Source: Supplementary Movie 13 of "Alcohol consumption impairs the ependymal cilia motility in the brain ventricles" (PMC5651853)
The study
The authors film living brain slices from mice and rats to examine the motile cilia of ependymal cells facing the brain ventricles, and test ethanol, added to slices or given to the animal.

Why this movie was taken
It belongs to the in vivo set. Two-month-old Wistar rats received water or ethanol (6 g per kg) by oral gavage, for seven days; the brain was then dissected. By its label, this is the third ventricle of an ethanol-treated rat, with cilia of "type I", a class defined by beating frequency and angle. Single greyscale panel, differential interference contrast, no fluorescent marker. The legend states 200 frames per second; the file has 200 frames. The printed clock runs 00:00 to 00:31, units not given, and its relation to that rate is unclear. No scale bar.

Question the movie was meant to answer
How do type I cilia in the third ventricle beat after the animal has been given ethanol, compared with water controls?

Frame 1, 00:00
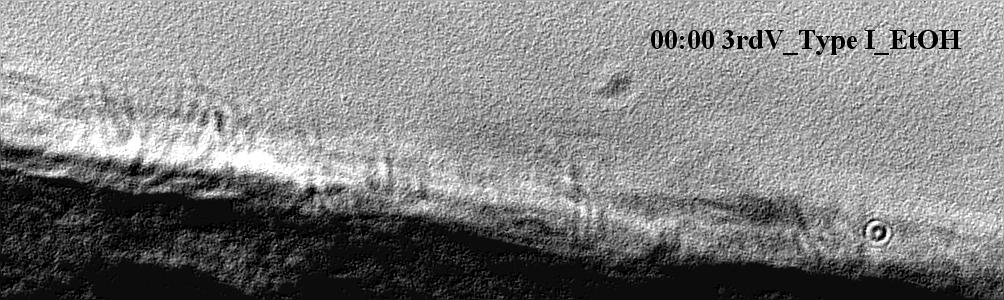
This is the wall of a rat's third ventricle in profile: the thick brain tissue is the dense side, the open fluid space lies opposite, and between them ependymal cells raise tufts of motile cilia into the fluid. In ependyma generally, each cell carries dozens of cilia, anchored by basal bodies aligned in one direction. Inside each 9+2 axoneme, dynein arms burn ATP to slide neighbouring microtubule doublets; because the doublets are linked and anchored, sliding becomes bending, with a power stroke and a recovery stroke that push cerebrospinal fluid along the wall.

By its label, this animal received ethanol by gavage, so the test is whether repeated exposure leaves a lasting change in the beat, for instance through dynein regulation or ATP supply. In ciliated airway, brief ethanol speeds beating and prolonged exposure blunts that response, so either direction is plausible.

At this instant the cilia still stand on the surface as fine, mostly upright streaks, grouped in patches with sparser stretches between, so the border has not been stripped bare. Some apparent gaps may be cilia out of focus. A round particle and a fainter fleck lie in the fluid and could report flow. One still cannot show whether the cilia are beating.

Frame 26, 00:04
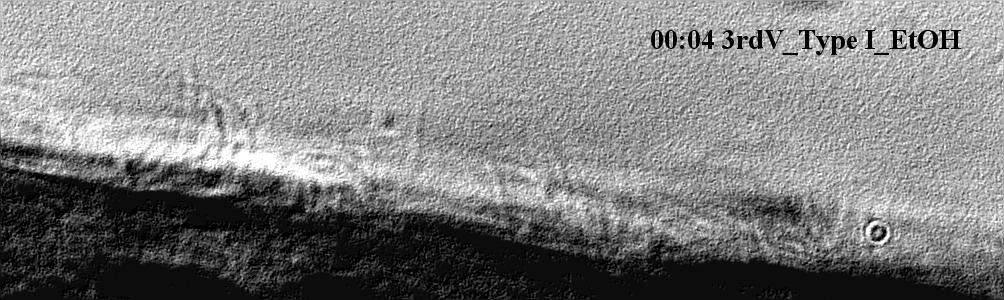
The ependymal cilia are beating, which the opening still could not show. In the middle of the wall, tufts stand upright, fade or lie low, then return as curved or tilted arcs, and the tissue edge beneath them stays put. This fits bending by active dynein, so the motors still have ATP in this ethanol-exposed tissue. Neighbouring tufts differ in posture at the same instant, so they occupy different phases. If 200 frames per second holds, the interval lasts only about an eighth of a second.

One tuft nearer the bright edge seems to hold an upright posture, but it is not stalled: its cilia switch between two neighbouring shapes in nearly every successive frame, so it beats in a small arc close to the fastest rhythm this frame rate can show. Beyond it, at the far end, streaks that vanish come back after about four frames, or 20 milliseconds.

The loose fleck has gone, and small bodies caught in two successive frames jump from the side of the ringed particle toward the far end, so the fluid moves that way. The ringed particle itself never moves and does not report flow.

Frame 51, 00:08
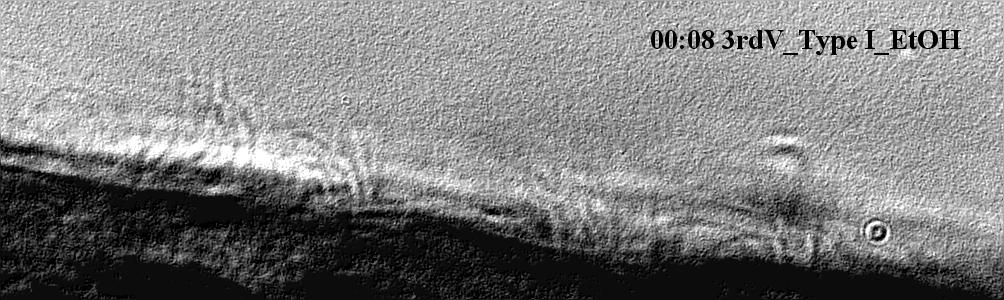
The cilia go on cycling, with no sign over this interval that the beat is failing. In the middle of the wall, successive tufts fan upright, sink toward the surface and rise again while the cell border beneath them stays still, so the axonemes themselves are bending rather than the slice shifting. Tufts a short distance apart reach their upright posture at different moments, which supports different phases, but no crest can be followed from cell to cell, so a metachronal wave remains a guess.

The tuft by the bright edge keeps changing shape: its cilia hook over and straighten again and again. Its bases and overall stance barely move, so it probably bends through a smaller arc, or swings partly toward the viewer.

A bright body now lies above the cilia near the ringed particle, for this single frame, as expected of debris swept past by moving fluid. The dark haze under it has been there from the start and is probably cilia out of focus. Dynein clearly still works after ethanol; whether it works more slowly needs beat counts and the water control.

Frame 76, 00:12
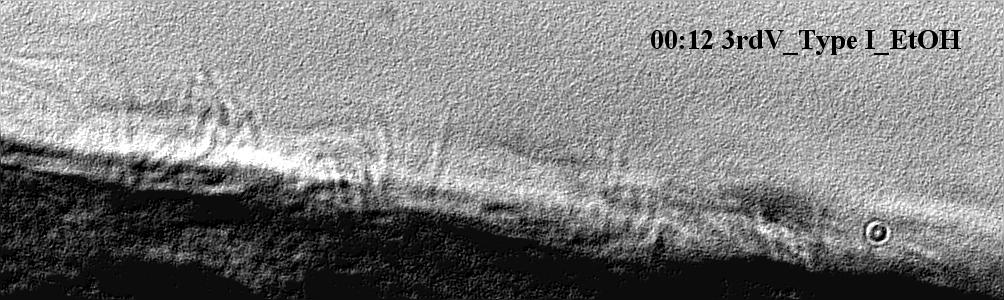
The ependymal cilia keep beating, and some clearly swing through wide arcs, which matters because type I is partly defined by beating angle. At the end of the wall beyond the upright tuft, long cilia stand nearly straight, then are lost, and faint streaks lie nearly parallel to the surface. Such shape changes fit dynein sliding doublets in only part of the axoneme at a time. The far end repeats about every four frames, roughly 20 milliseconds at 200 frames per second, or just under 50 Hz. That is close to the 36 to 48 Hz known for rat ependyma (PMC3555703, PMC10442439), so the stated frame rate is believable. The upright tuft again changes mainly near its tips.

Mid-wall cilia stand up, flatten or loop over, and rise again several times, more slowly and less regularly than the far end, so neighbouring stretches do not share one rhythm. A water control is still needed before any of this can be called slowing.

The bright body is gone within one frame, carried toward the far end, and its place above the cilia is empty again.

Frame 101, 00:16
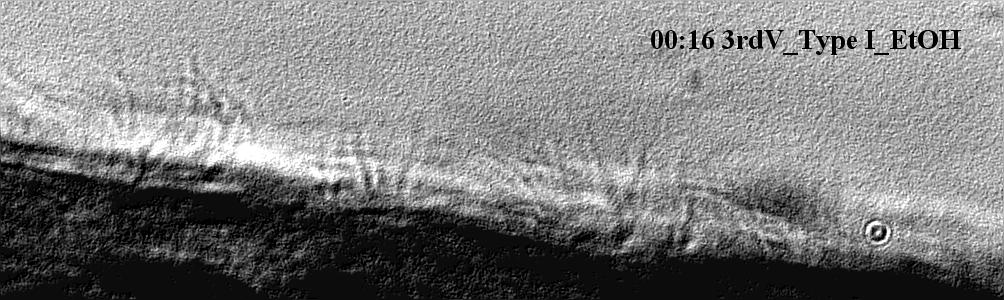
The ependymal cilia keep cycling, and the mid-wall stretch passes through nearly its whole range of postures: a fan stands up, hooks over, lies almost parallel to the surface and stands again. The hooked shape comes back about every six frames, near 30 milliseconds at 200 frames per second, so these cilia complete roughly 33 to 36 beats per second, slower than the far end. Each cilium's dynein therefore still drives wide bends, and the low phase may be the recovery stroke, though stroke direction remains unproven. The upright tuft keeps its stance while cilia beside it, toward the far end, come up, so neighbouring cells still differ in phase and rate.

The fluid is moving too. Large and small bodies step away from the ringed particle toward the far end, drifting slightly off the wall. They cover three to four cilium lengths in each frame, several times the average speed of a cilium tip if frames are 5 milliseconds apart. Current in the bath is therefore a likelier driver than these cilia. Nothing here shows decline after ethanol.

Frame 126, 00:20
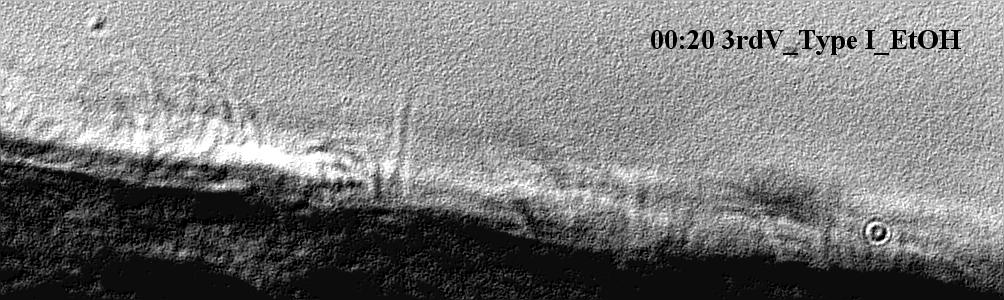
A slender group of ependymal cilia, between the upright tuft and the mid-wall, rises and falls again and again. A pair stands straight, drops, returns as several tilted and slightly curved cilia that spread apart, drops once more and stands straight at the end. The gaps between these risings run from about 20 to 50 milliseconds at 200 frames per second, and the group as a whole shows no single rhythm. Several cilia with different timings, crossing in and out of focus, would give this pattern; so would an irregular beat. Dynein is plainly active here, but this group cannot supply a rate for judging ethanol.

Mid-wall cilia flatten, hook over and fan upright on their own schedule, so phases still differ between cells. The upright tuft keeps its stance while its shape goes on alternating, and looped cilia spread beside it by the end.

The clearest flow event comes early. A large body crosses the ventricle in three successive frames, from above the ringed particle toward the far end, in steps of about three cilium lengths. A smaller one later moves the same way.

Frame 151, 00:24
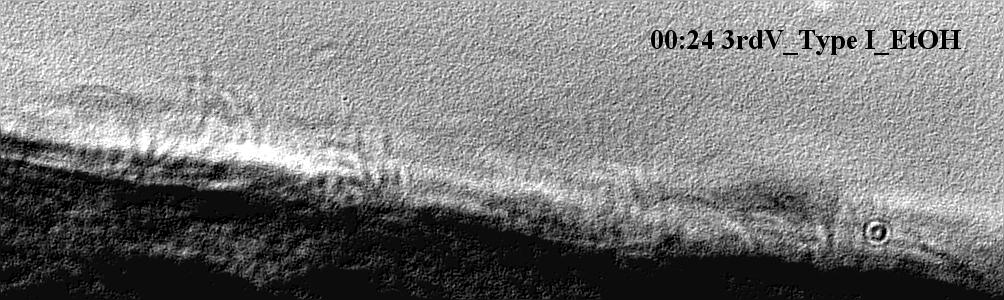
The ependymal cilia keep cycling, and those beyond the upright tuft show distinct shapes within the beat. A long cilium or bundle there arches over, gives way to extended, tilted streaks, is lost, then stands nearly straight and arches again. Because the axoneme alternates between strong curvature and a straighter form, dynein is probably active on opposite sides in turn; which shape belongs to the power stroke is unproven.

Followed frame by frame, the arch returns every four to five frames, about 20 to 25 milliseconds at 200 frames per second, so these cilia beat at roughly 45 to 50 Hz. That is within the range known for rat ependyma, but below the 60 Hz minimum the authors set for type I. One movie cannot say whether ethanol brought it there.

Near the slender pair, cilia tilt, loop and stand again, though shorter and more crowded, while mid-wall fans rise and sink. The upright tuft holds its stance but alternates shape almost every frame. Bending remains vigorous after ethanol. A large body again passes quickly from the ringed-particle side toward the far end.

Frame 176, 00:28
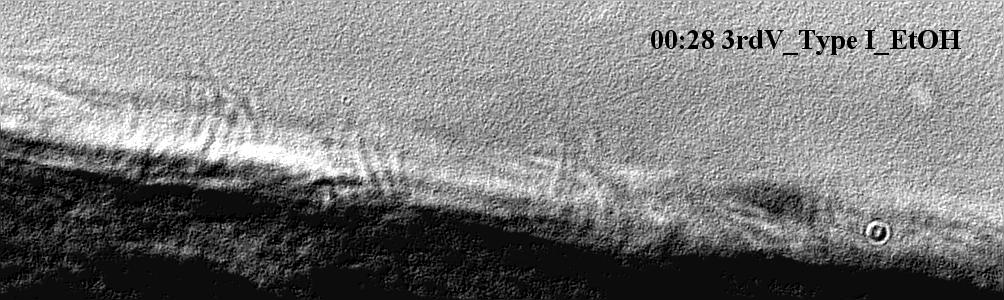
The ependymal cilia at the far end alternate between two postures throughout this interval. Long streaks leaning along the wall appear, give way to short upright streaks, and appear again about four frames later, three or more times in a row. The low shape is therefore one brief phase of each beat, near 20 milliseconds long in all at 200 frames per second, and not a pause. It could be the recovery posture, or several cilia overlapping as they sweep past. Dynein here is restarting the bend on every cycle.

Mid-wall cilia hook over, stand up, lie flat and hook again, with returns every three to six frames and less regularity than the far end. A slender group farther along stands at other moments, so neighbouring cells reach their upright posture at different times and probably at different rates.

Bodies in the fluid go on stepping from the ringed-particle side toward the far end, so the current has kept its direction. Dynein-driven bending remains vigorous after ethanol, and the amount of movement along the wall is about what it was at the start.

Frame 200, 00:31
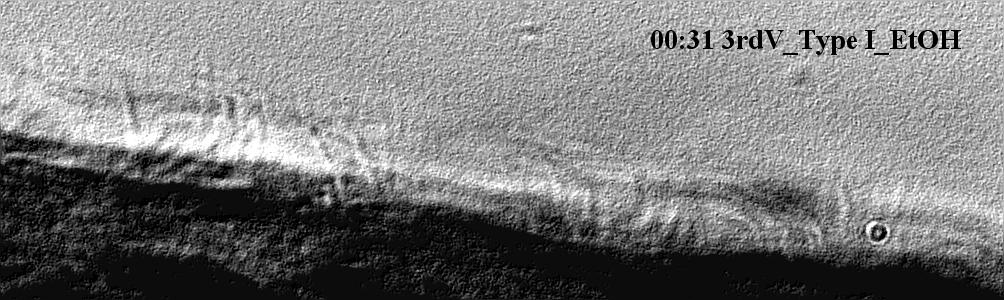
The ependymal cilia at the far end keep alternating between long streaks along the wall and upright or arched cilia, and end as a short upright streak, as expected if dynein keeps restarting the bend. They show no stall.

The neighbouring tuft still switches shape almost every frame, faster than anything else on the wall. Its rhythm lies just below 100 Hz at 200 frames per second, about twice that of the far end. The tuft may truly beat that fast, or pass through the same shape twice per beat; a faster rhythm could also be folded down by the frame rate. The slender group thins, sends up one long straight cilium, stands together as parallel curves, and finally bends over. Mid-wall cilia and those beside the ringed particle follow other timings, so cells still differ in phase.

Ethanol has therefore not abolished beating in this ventricle, and movement in the last frames is within a few per cent of that in the first. Whether frequency or angle changed still requires measured angles, a faster camera and several water controls.

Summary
Ependymal cells of the rat third ventricle raise tufts of motile cilia into the fluid. In motile cilia generally, dynein slides linked axonemal microtubules, which bends the cilium and propels cerebrospinal fluid. From 00:00 to 00:31 the cilia stood, hooked over, flattened and rose again while the tissue edge stayed still, so the axonemes themselves were bending. If 200 frames per second holds, the movie lasts one second, and different stretches keep different rhythms: about 48 Hz at the far end, a weaker 36 Hz in the mid-wall, and no single rate in the slender group. The upright tuft changes shape in almost every frame, near 92 to 97 Hz, which may be a doubled or folded reading. The amount of movement hardly changes from start to end. Drifting bodies travel from the ringed-particle side toward the far end, three to four cilium lengths per frame. The printed clock also reaches 00:31 in two control movies, so it is a poor guide to real time; rates of 36 to 48 Hz, as known for rat ependyma (PMC3555703, PMC10442439), favour 200 frames per second.

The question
This movie answers the question only partly. Cilia labelled as ethanol-treated still beat repeatedly and bend strongly, with no decline over the second filmed. Far-end cilia (00:24 to 00:31) and the mid-wall (00:12 to 00:16) beat at about 48 and 36 Hz, below the 60 Hz minimum set for type I, which would fit slowing but does not prove it. In the one third-ventricle type I water control compared, tufts gave peaks near 30, 37 and 63 Hz, and the 37 Hz peak may come from tissue shaking near 19 Hz. The two movies therefore overlap. At 200 frames per second, beats above 100 Hz would also be misread. Angles were not measured. The file supplied as Movie 12 is labelled as the type II control that legend 13 describes, so the two files were probably exchanged and the ethanol label here is likely right. An answer needs faster filming and several animals per group.

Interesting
First, neighbouring stretches differ in rate as well as phase (far end against mid-wall, 00:12 to 00:16). Cells at different rates cannot hold a fixed lag, so one wave along the whole wall is unlikely. Partly shared phase at the far end hints at local coupling, though long overlapping cilia could mimic it. I am fairly sure of the rates, not of coupling. Space-time plots in more viscous medium could test it.

Second, the tuft near the bright edge alternates about twice as fast as the far end, through a small arc. It may be a genuinely faster, narrower beat, nearer to the type I definition, or a slower beat seen twice per cycle with its plane tilted toward the viewer. Filming at 500 or more frames per second and several focal planes would decide.

Third, the fluid moves several times faster than cilium tips should at 200 frames per second, and in one direction. Bath current is my first guess; a longer frame interval than stated is the alternative. My confidence in direction is high, in cause low. Tracking beads with the perfusion stopped, and in slices whose cilia are paralysed, could tell.

